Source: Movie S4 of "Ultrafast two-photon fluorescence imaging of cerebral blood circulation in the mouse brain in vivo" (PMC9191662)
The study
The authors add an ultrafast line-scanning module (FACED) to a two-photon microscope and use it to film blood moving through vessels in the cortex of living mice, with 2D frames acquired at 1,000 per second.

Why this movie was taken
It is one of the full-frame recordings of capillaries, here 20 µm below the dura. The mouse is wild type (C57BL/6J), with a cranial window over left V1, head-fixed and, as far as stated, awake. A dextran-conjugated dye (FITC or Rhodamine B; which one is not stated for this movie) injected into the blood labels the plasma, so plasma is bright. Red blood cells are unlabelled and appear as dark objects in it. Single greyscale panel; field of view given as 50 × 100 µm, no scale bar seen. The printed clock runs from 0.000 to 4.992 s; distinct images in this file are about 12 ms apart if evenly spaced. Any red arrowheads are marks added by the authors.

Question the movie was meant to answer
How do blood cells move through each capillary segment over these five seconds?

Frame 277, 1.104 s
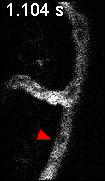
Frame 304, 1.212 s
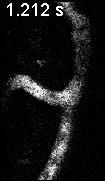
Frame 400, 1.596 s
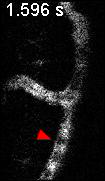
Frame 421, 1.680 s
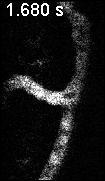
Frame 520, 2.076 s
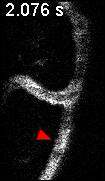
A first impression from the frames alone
The three reversals form a short burst about half a second apart, the last one largest. Seen: the lower stream stops and backs up at 1.104, 1.596 and 2.064 s, so onsets are about 0.49 and 0.47 s apart. Retreat is about 3-4, 4 and 11-12 µm, and each turns forward within about 75 ms. No equivalent reversal occurs near 0.62 s or 2.53 s. The authors mark each onset, but the background mentions neither the near-equal spacing nor the larger last event. Established: a mouse heartbeat lasts roughly a tenth of a second, so a reversal on every beat would be far more frequent. Inference: a slower drive such as breathing or a brief movement, or an upstream cell jam that builds and clears, could act on a feeder with very little driving pressure. Two intervals cannot establish a rhythm, and chance is a real alternative.

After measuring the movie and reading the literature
Capillary blood backs up while its neighbour accelerates
In one small vessel of a living mouse brain, blood briefly ran backwards three times about half a second apart and then nearly stopped a fourth time; the vessel joining it ran faster in all four, which speaks against a shared heartbeat, breath or movement, though the cause was out of view.

Two small vessels, upper and lower, join and drain to the left. The first reader said the lower one reverses three times about half a second apart, the third time furthest. That holds, 3 of 3. The kymograph streaks bend back together, at 1.110-1.134, 1.602-1.638 and about 2.06-2.13 s, with retreats of 2.9, 3.2 and 12.8 um.

The spacing means little. A fourth event, a near-stall at 2.24-2.27 s, comes 0.16 s after the third minimum, and no reversal follows in the last 2.7 s. Movie S5, the paper's other reversal movie, has irregular gaps of 0.10-0.83 s. Two equal gaps could be chance.

The reader also missed the neighbour. In 4 of 4 events the upper inflow runs at 0.71-0.86 mm/s, above the 99th percentile of quiet windows (0.67). Over the burst the two inflows are anticorrelated (-0.85, strongest at zero lag), but not in quiet stretches. The image does not shift in-plane. A shared heartbeat, breath or movement should act on both inflows alike, so a global drive is unlikely, though no physiology was recorded with the movie and axial motion is untested.

The best explanation is a brief failure of feed to the lower vessel from upstream, about 50 percent. It predicts a faster neighbour and weaker outflow. A role-swapped episode at 3.75-4.1 s, with upper slow, lower fast and outflow low, fits too. Several measurements go against a tidy version. Outflow is clearly low in only 2 of 4 events. The upper speed-up around the second reversal starts about 0.1 s early. The upper vessel is as fast in four other runs. At 4.45 s the lower vessel slows without any upper rise. A surge in the upper inflow or shifting red-cell load in hidden branches therefore remain real rivals. No plug, upstream node or exit for the retreating blood is in view: the cause is inferred.

The finding is already plotted. SI Fig. S1C-D boxes the three reversals, shows the third as deepest, and contains the fourth dip and the later features. The text notes only that flow occasionally reversed. The neighbour's speed-up is not plotted for this movie; Figs 4 and 5 treat other fields.

Nearest in mechanism is PMC8421069, where simulated single-capillary blocks reverse adjacent vessels. What is left as new is the simultaneous speed-up of the sibling, in four events at one junction of one animal. The test is the original 1 kHz data for all three vessels, and more converging junctions with the upstream node in view.

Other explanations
1. Surge in the upper inflow raising junction pressure: 20 percent. For: upper rises in 4 of 4, and about 0.1 s early in E2. Against: outflow should rise, but is clearly low in E2 and E3; upper is fast in four other runs without reversal. 
2. Shifting red-cell load in hidden connected branches, no discrete plug: 22 percent. For: flow fluctuations from red-cell distribution are known (PMC6750893); speeds vary outside the events. Against: abrupt events; no anticorrelation in quiet time. 
3. Global drive (heartbeat, breathing, movement): 5 percent. For: two near-equal gaps. Against: inflows change oppositely, in-plane shift about zero (axial motion untested), fourth event 0.16 s later, none in the last 2.7 s. 
4. Outlet blockage: 2 percent. For: low outflow in E2 and E3. Against: both inflows should slow, yet the upper rises in 4 of 4. 
5. Sampling or tracking artefact: 1 percent for the reversals, which are visible directly and in the authors' 1 kHz plot. Upper and left speeds rest on 12 ms sampling and were not checked at 1 kHz.

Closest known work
PMC9191662 (source; passages and the figures listed opened): same reversals plotted; sibling vessel not plotted. 
PMC8421069 (passages read), nearest for mechanism: simulated occlusion of one capillary reverses flow in an adjacent vessel for the 2-in-2-out topology; it cites Nishimura 2006 (not opened) for in vivo reversals downstream of an occluded capillary. Differs: imposed lasting block; here spontaneous, about 0.1 s, block not seen. 
PMC6750893 (passages read): negatively correlated outflow velocities at a diverging bifurcation; here converging inflows, only around events. 
PMC12340613 (passages read): some capillaries nearby show raised flux or oxygen during a stall. 
PMC6516827 (passages read): fast single-cell retinal flow; no reversal in passages found. 
PMC10495839 (search abstract only): stall detection. 
Left as new: only the simultaneous sibling speed-up, 4 of 4 events at one junction.

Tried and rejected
Half-second rhythm: rejected as a description of all events (E4 after 0.16 s; S5 gaps irregular); chance cannot be excluded for two gaps. Always-on trade-off between inflows: rejected (quiet r 0.18 and -0.04; no upper rise at 4.45 s). Outflow fall in every event: my earlier wording, for E1-E3, was too strong; clear only in E2 and E3. Brain movement: in-plane shift negligible, axial untested. Heartbeat: no clear 8-13 Hz peak in the lower vessel, so beat locking could not be tested. Exact flow budget: not claimed, widths too coarse. The full-record left trace has mistracked spikes near 2.9 and 4.75 s, and the upper trace jumps near 4.33 s.

